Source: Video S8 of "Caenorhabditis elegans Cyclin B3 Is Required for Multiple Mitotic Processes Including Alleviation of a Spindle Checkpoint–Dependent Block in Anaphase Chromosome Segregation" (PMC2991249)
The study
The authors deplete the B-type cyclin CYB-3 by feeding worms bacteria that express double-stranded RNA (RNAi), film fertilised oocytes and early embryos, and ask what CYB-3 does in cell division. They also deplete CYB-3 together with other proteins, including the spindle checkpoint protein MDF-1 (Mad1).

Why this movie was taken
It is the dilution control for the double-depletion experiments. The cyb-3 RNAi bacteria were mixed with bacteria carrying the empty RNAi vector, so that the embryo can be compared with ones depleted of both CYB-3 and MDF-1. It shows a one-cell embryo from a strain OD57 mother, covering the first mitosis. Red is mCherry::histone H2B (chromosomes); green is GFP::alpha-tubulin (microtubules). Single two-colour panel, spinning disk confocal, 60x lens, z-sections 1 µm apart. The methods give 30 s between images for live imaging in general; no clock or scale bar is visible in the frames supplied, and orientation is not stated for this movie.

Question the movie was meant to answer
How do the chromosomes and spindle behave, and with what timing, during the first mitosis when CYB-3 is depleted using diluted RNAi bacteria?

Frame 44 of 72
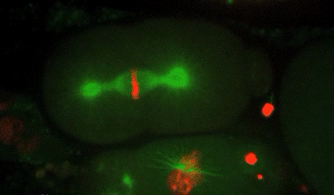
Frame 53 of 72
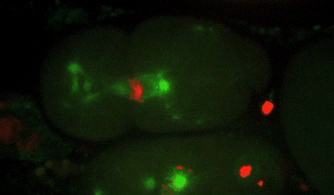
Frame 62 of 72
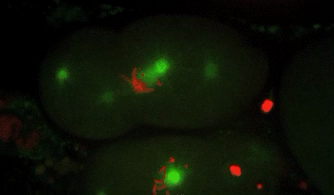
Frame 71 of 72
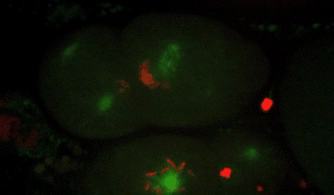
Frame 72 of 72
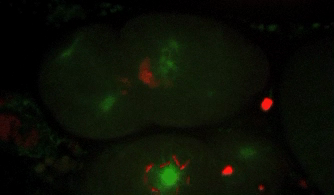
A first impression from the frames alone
A full centrosome cycle runs with no interphase nucleus between two mitotic exits. Seen: both centrosomes open and fragment from about frame 47. Four compact tubulin foci are present by about frame 61, and the bright one opens again by frames 69-72. The H2B goes from plate to ragged band to rods to a smoother mass without ever forming a round nucleus. The two break-ups lie about 24 frames apart, or about 12 min if frames are 30 s apart. Established: centrosome duplication and cytoplasmic Cdk oscillation can continue when chromosome events fail. Inference: the centrosome and cortical oscillator has uncoupled from the nuclear cycle, and the second mitosis may have started without nuclear envelope reassembly or a normal S phase. The chromosomes would then be unreplicated, or re-replicated while still cohered.

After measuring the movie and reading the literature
Centrosomes cycle again while chromosomes stay undivided
In one worm zygote short of cyclin B3, the spindle poles broke up, re-formed as four, and three of the four began to break up again about 11-12 minutes later, while the undivided chromosomes never formed a visible nucleus; the paper already reports the first part of this.

What cannot be tested comes first: these data have no centriole, envelope or replication marker. Whether S phase was skipped, and whether the foci hold duplicated centrioles, stays open.

The first reader's description otherwise holds, in one embryo. After a long metaphase, 2 of 2 poles open and fragment from frame 47 while the furrow closes on an unsegregated plate. The delay from nuclear envelope breakdown, about 11 min at an inferred 30 s per frame, agrees with the printed 11:30. Four foci follow. Anterior A1 and posterior P2 regrow from weak signal to 4.7 and 3.7 times cytoplasm near frame 64; the chromosome-bound P1 peaks at 6.9 at 62. By 70-72 P1 is clumped, A1 drawn out and P2 dispersed. A2 remains compact, so the second break-up is 3 of 4 and cut off by the file's end.

The plate broadens at 52-54, splays as rods at 56-63 and gathers into a smoother mass by 69-71. A direct test found no nucleus: H2B excess around the chromatin is 2.5-5.1 grey levels, against 26-38 in the earlier pronuclei and 37-83 in the neighbouring embryo's nucleus, with no tubulin-free zone. The excess does rise by 1-2 levels after frame 50, and an envelope hugging condensed chromatin would be missed.

Recurrent centrosome behaviour with undivided chromatin suits a cytoplasmic timer that continues while chromosomes are held, but the cause is inferred. Evidence against a complete cycle is that P1 never lost its tubulin and brightened within 1-2 min, A2 did not break up, and no second furrow was identified in a noisy outline. A delayed first exit at P1 is a real rival.

Undiluted cyb-3 (S6) repeats the first half and ends before a second breakdown could occur. Chromatids separate in S5, S10 and S30. S27 keeps its plate but has no tubulin label. The second breakdown therefore has no replicate.

The source paper reports the main point: centrosomes disassemble, re-form, separate and nucleate microtubules with aligned chromosomes, discussed as uncoupling of the centrosome and nuclear cycles. Its figures on this treatment stop at or before first centrosome breakdown. Separase depletion is a related worm case. What remains is a continuation of a reported phenotype, seen once.

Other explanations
1. P1 never exited: an inherited half-spindle at persistent mitotic chromosomes, so 69-72 is its delayed FIRST exit. For: P1 signal is continuous and chromosomes stay condensed. Against: P1 nearly doubles after shedding its outer part, and A1 and P2 grow and fall independently. About 0.15 as main explanation; could hold for P1 alone.
2. Foci are acentriolar fragments. For: no centriole marker. Against: two per cell at the expected time, compact, growing after the true fragments vanish; S6 similar. About 0.07.
3. Brief nuclear assembly or decondensation at 50-56. For: plate widens, H2B sum dips, and the surrounding red rises by 1-2 grey levels. Against: that is under a fifth of the nuclear signal elsewhere, with no tubulin-free zone. An envelope close to condensed chromatin is not excluded. About 0.2; it would qualify 'no interphase nucleus' but not the centrosome events.
4. Focus or bleaching: explains the H2B sum dip and perhaps A2's dip, not rings, stretched lines and clumps. About 0.03.
5. The smoothing at 69-72: decondensation or defocused clumping, undecidable from four frames.

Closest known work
Nearest, opened: PMC2991249 (source). Same: breakdown, re-formation and separation of centrosomes with unsegregated condensed chromosomes, called uncoupling. Left as new: the start of a second breakdown in 3 of 4 foci and the plate splaying into rods on a half-spindle, one embryo.
PMC3722485 (passages opened): separase-depleted C. elegans; sisters do not separate, PCM disassembles normally, centrosomes part, successive mitoses run in one cell. Differs: centriole duplication often fails; no CYB-3 loss.
PMC5829501 (passages opened): PCM broken up by PP2A and pulling forces; some PCM persists when these are reduced, relevant to P1.
PMC3411242 (passages opened): extra CYB-3 dosage and anaphase timing; no centrosome recycling in passages returned.
Not opened, abstract only: PMC4521082 (replication needed for decondensation), PMC4215990 (centrosome/cell-cycle uncoupling in gut). Drosophila cyclin papers (source refs 28, 78): known only from the source's account; not found by search.

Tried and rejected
Summed H2B as decondensation or DNA-content readout: rejected, tilt/focus-sensitive. First polar-body window cut the body off as the embryo drifted (false fall to 80); corrected window steady. Second-furrow search: too noisy for a firm negative. H2B halo test: no nucleus, with a small rise noted. Red at P1 at 52-58 is likely bleed-through or colour compression. S27: no tubulin. S11 refused, movie limit.

